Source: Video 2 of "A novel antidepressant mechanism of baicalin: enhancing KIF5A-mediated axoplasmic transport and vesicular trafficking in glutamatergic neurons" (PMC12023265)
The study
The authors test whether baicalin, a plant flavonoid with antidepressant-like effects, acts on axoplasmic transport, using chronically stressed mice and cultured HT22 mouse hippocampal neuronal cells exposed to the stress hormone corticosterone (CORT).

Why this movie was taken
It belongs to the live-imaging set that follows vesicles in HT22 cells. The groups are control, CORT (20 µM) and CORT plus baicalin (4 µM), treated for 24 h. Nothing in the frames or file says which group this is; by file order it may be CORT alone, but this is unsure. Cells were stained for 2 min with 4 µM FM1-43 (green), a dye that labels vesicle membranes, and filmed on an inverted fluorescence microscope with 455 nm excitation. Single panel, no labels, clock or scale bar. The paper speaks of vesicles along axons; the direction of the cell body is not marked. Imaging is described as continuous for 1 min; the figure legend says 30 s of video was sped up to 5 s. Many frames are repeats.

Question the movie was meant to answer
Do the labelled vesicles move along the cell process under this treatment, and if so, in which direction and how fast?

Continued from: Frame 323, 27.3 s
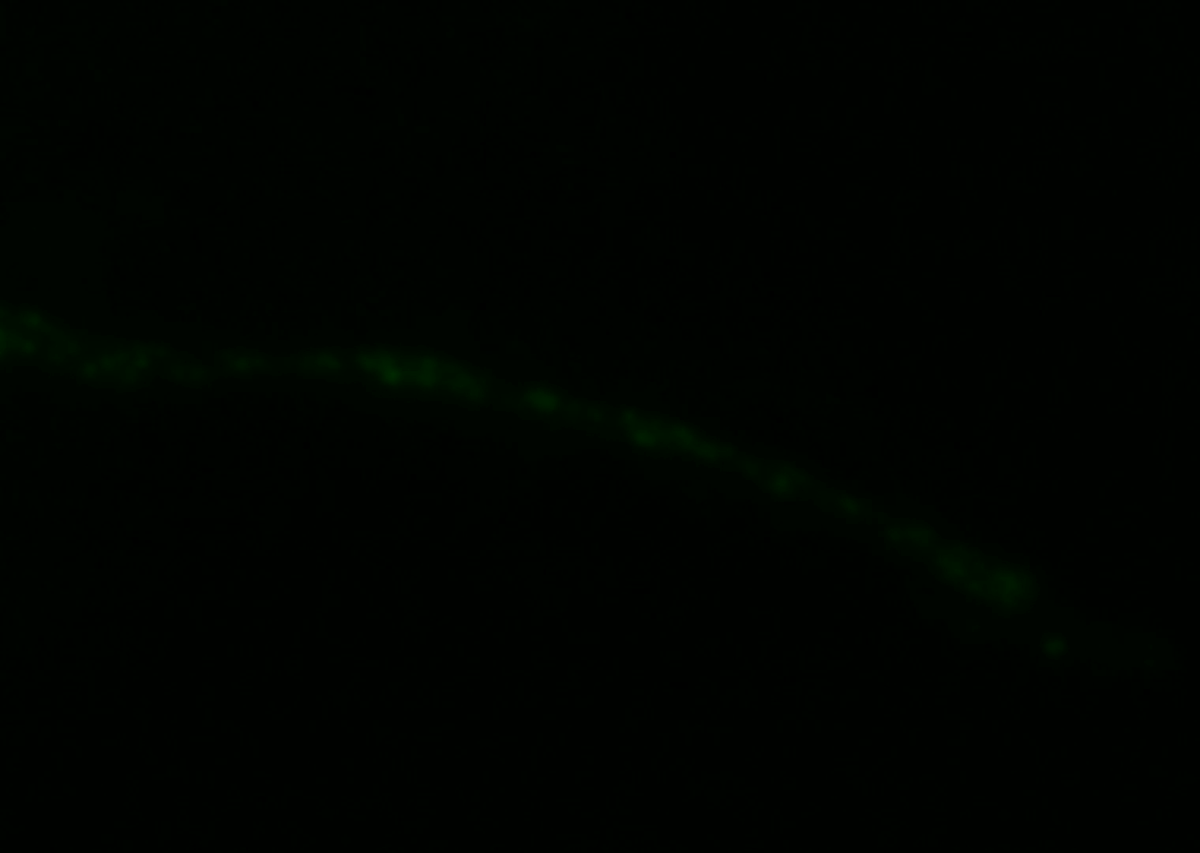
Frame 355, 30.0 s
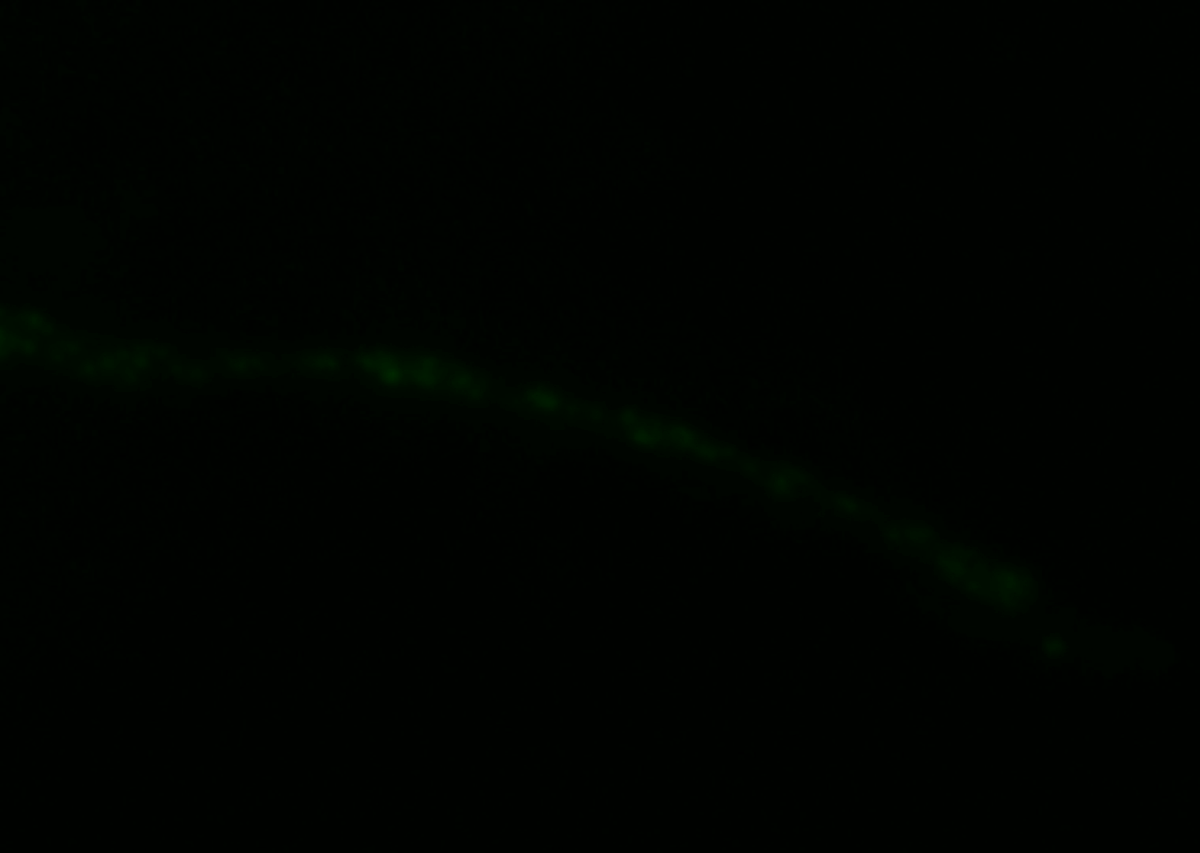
The vesicles end the movie parked. The punctum that left the mid-process cluster has stopped in the narrow segment beyond it, and the vesicles that travelled early remain where they came to rest in the crowded stretch. In the mid-process swelling the FM1-43 spots keep their order, and the single spot beyond the sparse neck and the lone punctum hold their places. No labelled cargo is seen to pass from one swelling to the next, although faint carriers would be missed in such dim label.

Most visible cargo therefore has near-zero net speed, and the few vesicles that moved did so slowly, over short distances and in both directions. Motors and tracks evidently worked at least locally, so weak engagement, crowding or tethering is a better guess than complete failure. Ordinary docking in varicosities, or dye still at the plasma membrane, could account for the parked majority. Matched control and baicalin movies with the group marked could link the limited transport to treatment, and washing off surface dye would show which puncta are internalised.

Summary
HT22 cells take up FM1-43 through the plasma membrane, so the puncta are probably endocytic vesicles, although some could be dye still at the surface. In neurons generally, kinesins and dynein carry such cargo along microtubules. Here, at 0.0 s, the vesicles crowd into several swellings of one process, separated by sparse necks, with a lone punctum past the last cluster. Most of them, including the lone punctum, keep their places to 30.0 s.

A minority move slowly. From 0.0 to about 14 s, in the crowded stretch near the end opposite the lone punctum, puncta on one edge travel toward the lone punctum while another comes the other way; they pass side by side at about 10 to 11 s, then park. Between about 17 and 19 s a dim punctum there reverses by about one vesicle width. By about 22 s a small punctum separates from a mid-process cluster into the next neck, and it has stopped by the end. Label fades throughout, and the process shows no obvious retraction or breakage.

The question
The movie answers this partly. Most visible vesicles do not travel, but a few do, in both directions. The clearest one moves nearly two vesicle widths away from the lone-punctum end in about 14 s of video; a punctum on the edge covers roughly four to five widths the opposite way before merging with the group. Both directions coexist, so there is no single net direction. No visible cargo crosses from one swelling to the next. The unmarked cell body prevents calling either direction anterograde or retrograde, and the missing scale and uncertain playback rate prevent a speed in µm/s. Faint carriers could be missed, especially late.

The paper's two other movies, whose groups are also unmarked, show slow movement too. In Video 1, with the cell body in view, some puncta shift by about five vesicle widths (in the present movie's widths), mostly away from it, so movement there is more widespread than here. This fits reduced transport in the present cell, but one cell per movie and unknown groups do not establish corticosterone as the cause.

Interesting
1. Opposing vesicles pass each other in one stretch while neighbours stay parked (0.0 to 14 s). Separate microtubules or motors of opposite direction would explain this. The movement is clear, its motor unknown. Kymographs with a marked cell body and kinesin or dynein inhibition would test it.

2. The early traffic stops by about 14 s, and little moves afterwards. Docking in a crowd, loss of motor engagement, light damage or simple pausing could be responsible. In the other two movies puncta still move late despite similar fading, which weakens fading or light as the whole explanation, though dye load and exposure may differ. Confidence is moderate that the stop is real, low on its cause. Lower exposure and longer recording would help.

3. Fading is uneven: the lone punctum falls to about a third of its starting brightness, the clusters to about half. Bleaching is likeliest, with focus change or dye loss possible for the lone punctum. One mid-process neck fills late, mainly because a small punctum enters it, while the emptiest neck stays sparse. A surface-dye quencher or washout, and an endosomal marker such as Rab5 or Rab7, would help distinguish these.

